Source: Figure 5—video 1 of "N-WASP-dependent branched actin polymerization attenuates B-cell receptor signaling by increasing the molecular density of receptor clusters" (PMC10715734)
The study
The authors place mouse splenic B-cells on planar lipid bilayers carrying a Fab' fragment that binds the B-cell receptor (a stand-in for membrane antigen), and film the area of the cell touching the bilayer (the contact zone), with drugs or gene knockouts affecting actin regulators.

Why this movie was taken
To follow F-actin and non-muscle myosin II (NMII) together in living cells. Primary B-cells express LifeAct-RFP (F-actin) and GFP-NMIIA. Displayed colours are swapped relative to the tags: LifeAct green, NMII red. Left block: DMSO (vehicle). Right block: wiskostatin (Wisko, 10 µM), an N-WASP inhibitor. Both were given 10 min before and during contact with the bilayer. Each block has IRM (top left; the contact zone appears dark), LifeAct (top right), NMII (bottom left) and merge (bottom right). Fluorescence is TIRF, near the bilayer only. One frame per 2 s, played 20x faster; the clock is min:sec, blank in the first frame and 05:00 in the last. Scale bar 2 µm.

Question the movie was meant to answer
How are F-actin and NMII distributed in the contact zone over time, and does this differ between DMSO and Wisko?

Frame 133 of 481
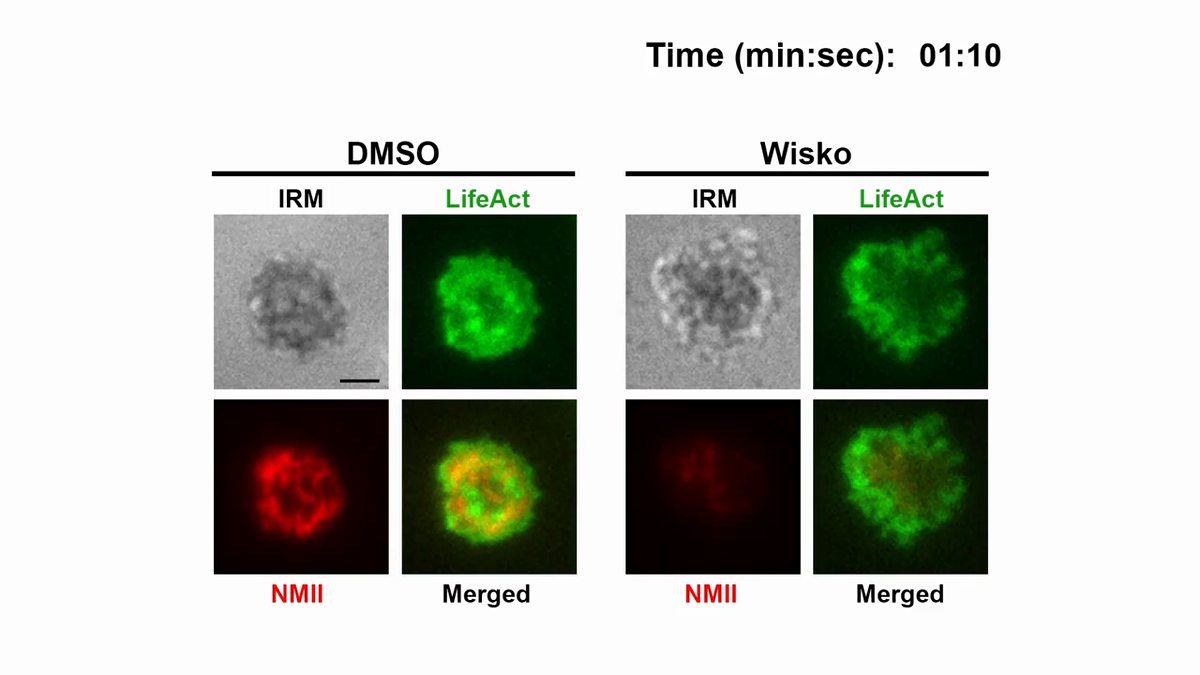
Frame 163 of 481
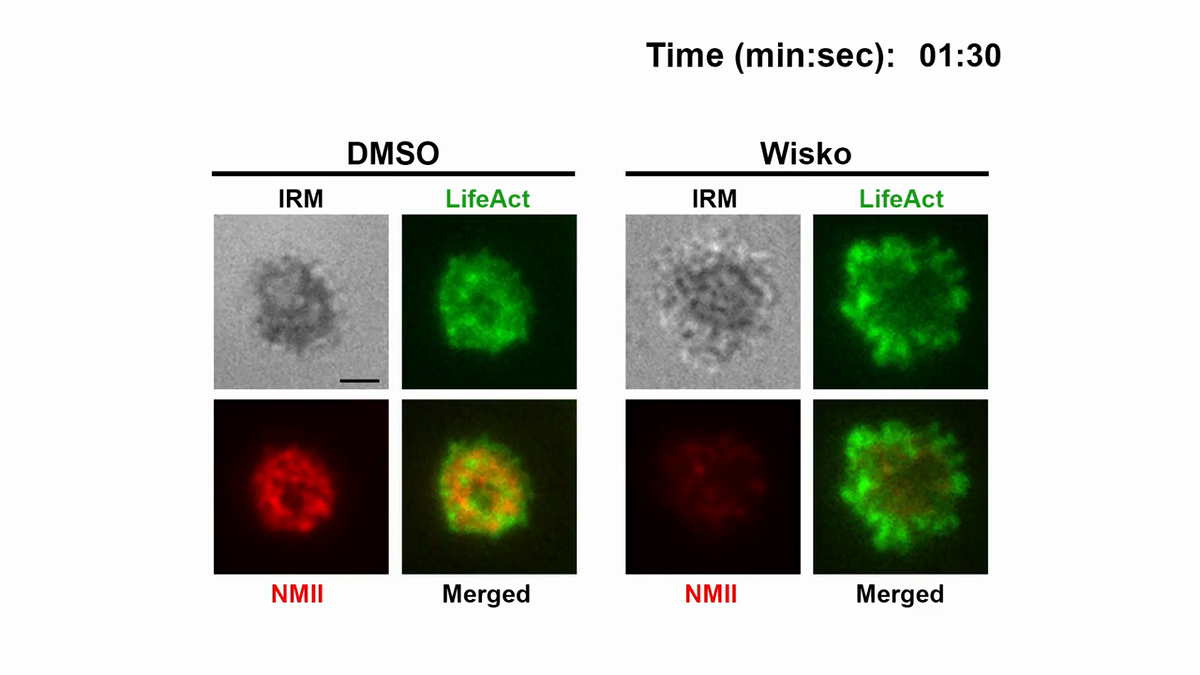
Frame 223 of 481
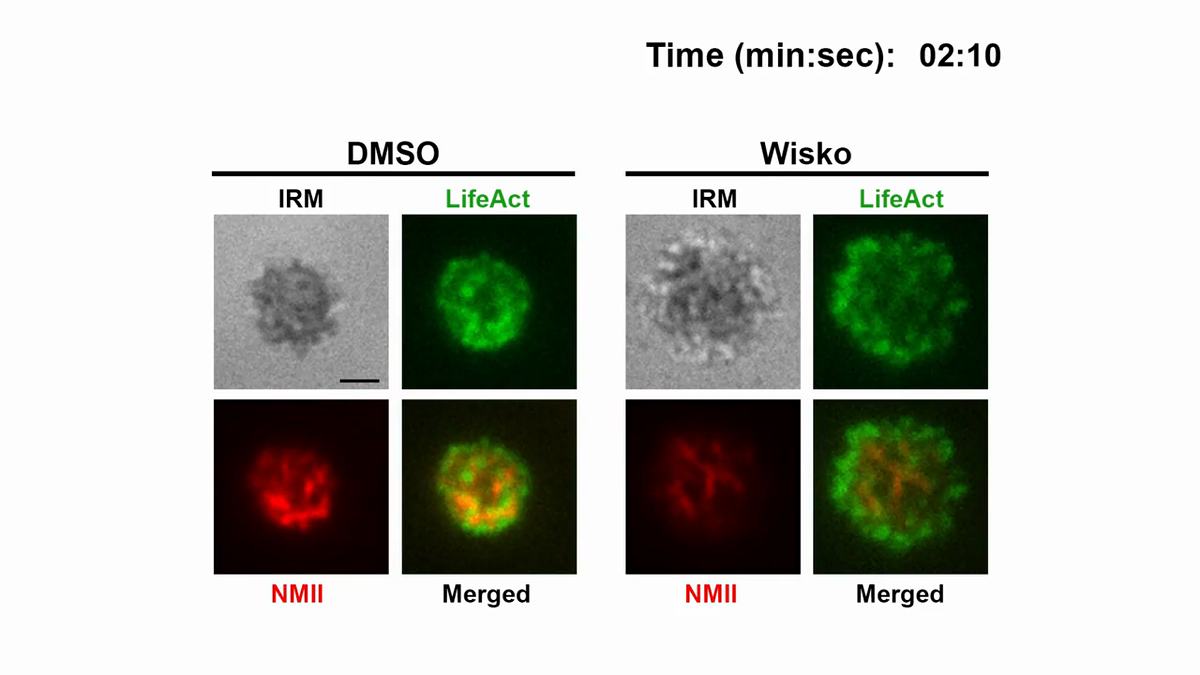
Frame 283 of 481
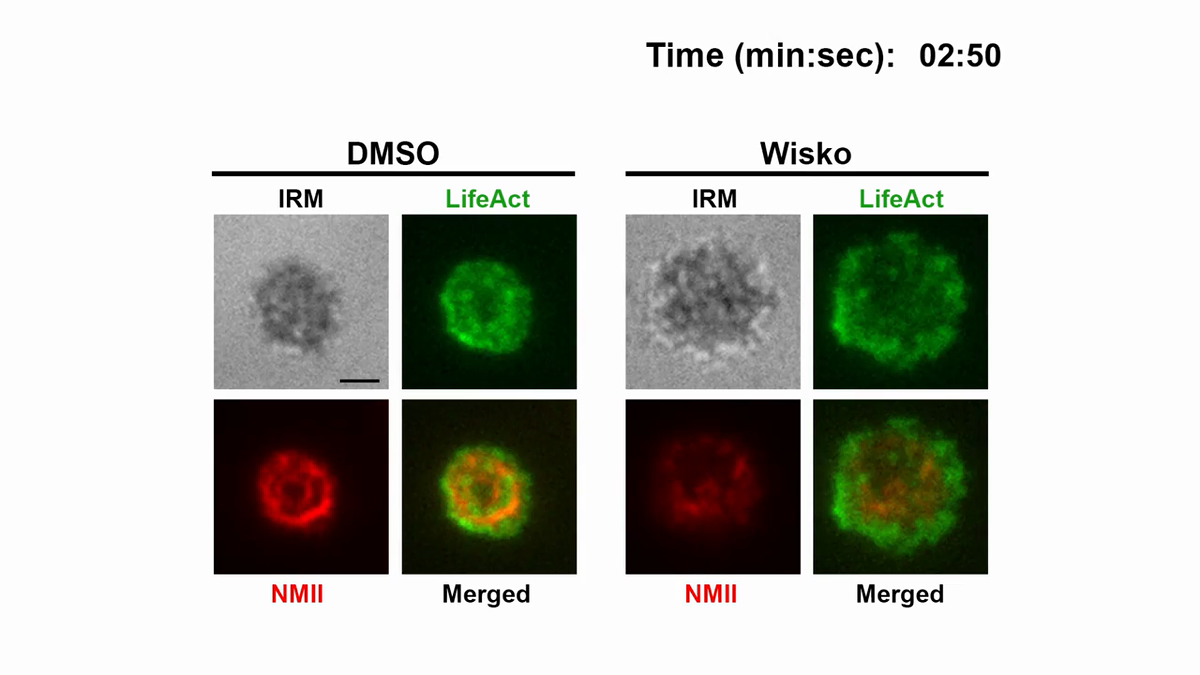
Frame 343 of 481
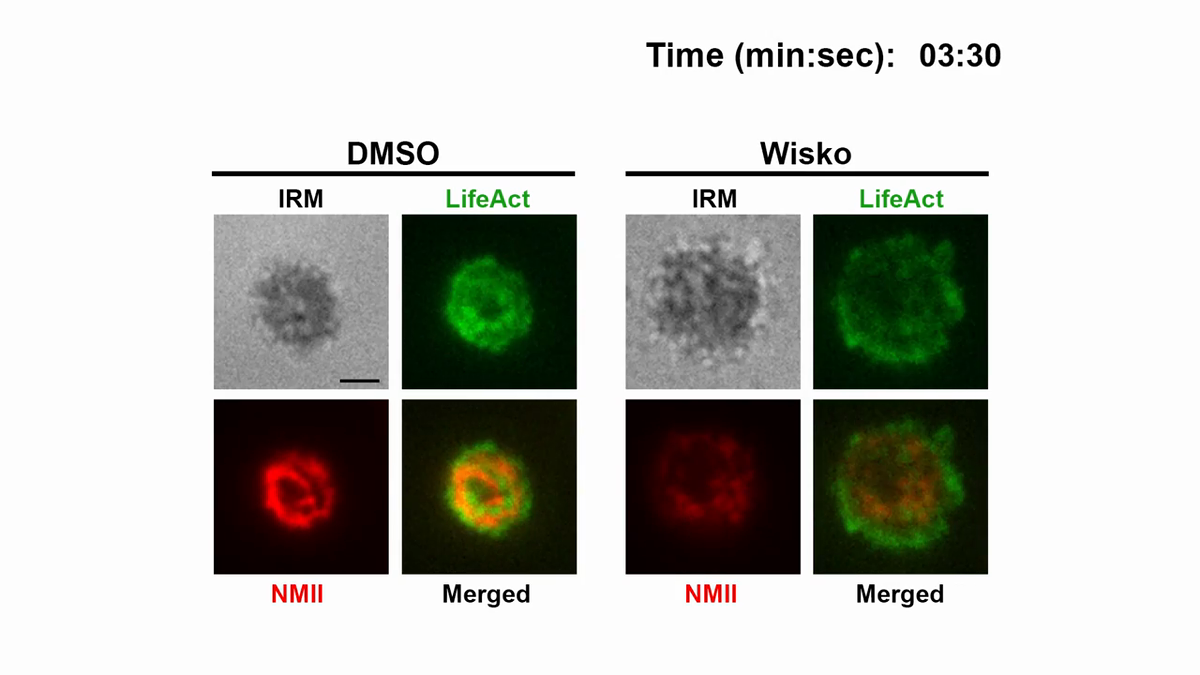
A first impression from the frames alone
NMIIA strands form a branching, roughly radial array rather than the circumferential ring of the control. From about 1:58 to 2:34 the wiskostatin cell has thick NMIIA strands that meet near the middle and point outward. The DMSO cell's strands mostly curve parallel to its margin. The notes treat the drug effect as sparse or weakly coupled myosin, but the difference may also be in orientation. Circumferential arcs shorten a perimeter, whereas a small aster pulls mainly on itself and may condense and disperse without moving the edge. Isotropic actomyosin lacking a dense branched border is known to form asters and foci in other systems. Here N-WASP-dependent actin might set arc geometry (inference from one cell).

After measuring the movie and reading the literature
One inhibited B cell's myosin lacks ring alignment
In one B cell treated with the N-WASP inhibitor wiskostatin, myosin strands branch around a small central hub but as a whole point in no preferred direction, whereas in the one untreated cell they line up as a ring; the untreated cell had a similar hub early on, so a drug-made star is not supported.

This rests on one wiskostatin cell and one control cell. The test the idea most needs, strand angles in many inhibited and N-WASP-knockout cells of equal contact area, cannot be run here: none of the three other movies shows myosin.

A B cell on antigen spreads, then contracts while myosin IIA gathers into a ring. The first reader saw, in a cell given an N-WASP inhibitor, strands meeting near the middle and pointing outward, and proposed that N-WASP-dependent actin decides between rings and asters.

What is seen. Thick branched strands are real, from about 2:02 to 2:34, in an unsaturated panel. They do meet near the centre: a hub about 1.3 micrometres in radius stays put and beats chance in 15 of 20 frames. My first report called it wandering; that was wrong. But convergence fades with distance, beating chance in 5 of 20 frames at 32 pixels and 1 of 20 at 45. Over the whole cell all 19 frames are directionless (mean +0.04), where a planted aster at or near the centre would score 0.35 to 0.68; an aster further off centre could be missed. The control is ring-like in the same period (-0.53), and dimming it does not change this; scaling for size leaves -0.44, only just outside its null.

The hub is not special to the window or the drug. The control has one as strong at 0:26-0:44 and the treated cell has one again after four minutes.

What counts against my own reading. I favour weakened, irregular ring ordering, but not a simple delay: the treated cell becomes partly ring-like (52 of 73 later frames) and then returns to zero at frame 441. Before one minute it leans radial about its centre. In the paper's fixed cells, N-WASP knockouts have no fewer myosin rings than controls at 3 minutes, and significantly fewer only at 7. So cell-to-cell variation remains a serious rival.

The source paper already states, citing this movie, that wiskostatin reduces myosin recruitment and ring formation. Its own panels show a broken ring at 2:30 in wiskostatin and no aster in four knockout panels; Figures 3 and 10 show no asters either. Elsewhere, B cells without integrin ligand have disorganized fibres with sparse arcs, and Arp2/3 inhibition with ligand increases arcs, whereas WAVE2 loss reduces them.

Untested: whether the drug, N-WASP, raised WASP phosphorylation, or merely the larger contact area causes the missing alignment. What is left as new is a strand-angle measurement in one cell.

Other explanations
(1) Cell-to-cell variation: 1 cell per arm; about 17% of flox cells have a ring at 3 min, so a ring-bearing control is not typical of that time in fixed cells, and knockout and flox do not differ at 3 min; another wiskostatin panel shows a broken ring at 2:30. Probability 0.25.
(2) Geometry: contraction packs myosin against the edge, so a contracted cell looks circumferential and a spread one does not. Size scaling of the filter lowers DMSO to -0.44, and limiting wiskostatin to 0.7 R (about the DMSO radius) gives -0.03, but edge confinement itself was not tested. Probability 0.10.
(3) Drug-specific radial aster, N-WASP actin setting arc geometry: for, a stable central hub of about 1.3 um in 15 of 20 frames and an early radial lean; against, 19 of 19 frames directionless over the whole cell where a near-central planted aster would be detected, equal hub in early DMSO, later arcs, no knockout aster. Probability 0.07.
(4) Imaging artefact: degraded control keeps its score, strands persist, interior NMII/LifeAct correlation only 0.13. Probability 0.03.

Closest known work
NEAREST: PMC10715734 (source, opened): less ring-like NMIIA with wiskostatin and N-WASP knockout, citing this movie. Left as new: only a strand-angle score and a small transient hub, in 1 cell.
PMC9142150 (opened): B cells on anti-IgM without ICAM-1 have disorganized short fibres and foci with sparse arcs (anisotropy measured); blebbistatin makes arcs a disorganized mesh; CK-666 with ICAM-1 increases arcs, against a simple branched-actin-sets-arcs rule. Differs: glass, super-resolution, no N-WASP test in the passages read.
PMC10705906 (opened): WAVE2 depletion reduces actomyosin arcs in A20 cells on ICAM-1 plus anti-IgG. Differs: WAVE2, integrin-dependent, fixed cells.
PMC6917489 (opened): B-cell actin foci with linear filaments and myosin IIa; CK666 replaces foci with fibres.
PMC9047714 (opened): GFP-NMIIA ring at contraction on the same Fab' bilayer; blebbistatin, Y27632 and SHIP1 loss reduce rings.
PMC8410080 (opened): fly embryo; smooth circular actomyosin borders require Arp2/3 in vivo.
PMC5316839 (abstract only): Arp2/3-driven vortices, stars and asters in HeLa.

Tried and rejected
My own first statement that the hub wanders came from a search over the whole cell; a central search shows it is stable at about 1.3 um, and it is withdrawn. 'Delayed ring' as a shown result is also withdrawn: order reverses at frame 441. First crops cut off the NMII panel and were redone (then 4, 6). The first hub/optical-flow script returned nothing, so no flow is claimed. Dimness and size were rejected as the whole cause. Fig 5A wiskostatin panels were compared with the movie only by eye; figure files were not available for numerical matching. LifeAct in CK-666 cells cannot report myosin angle.

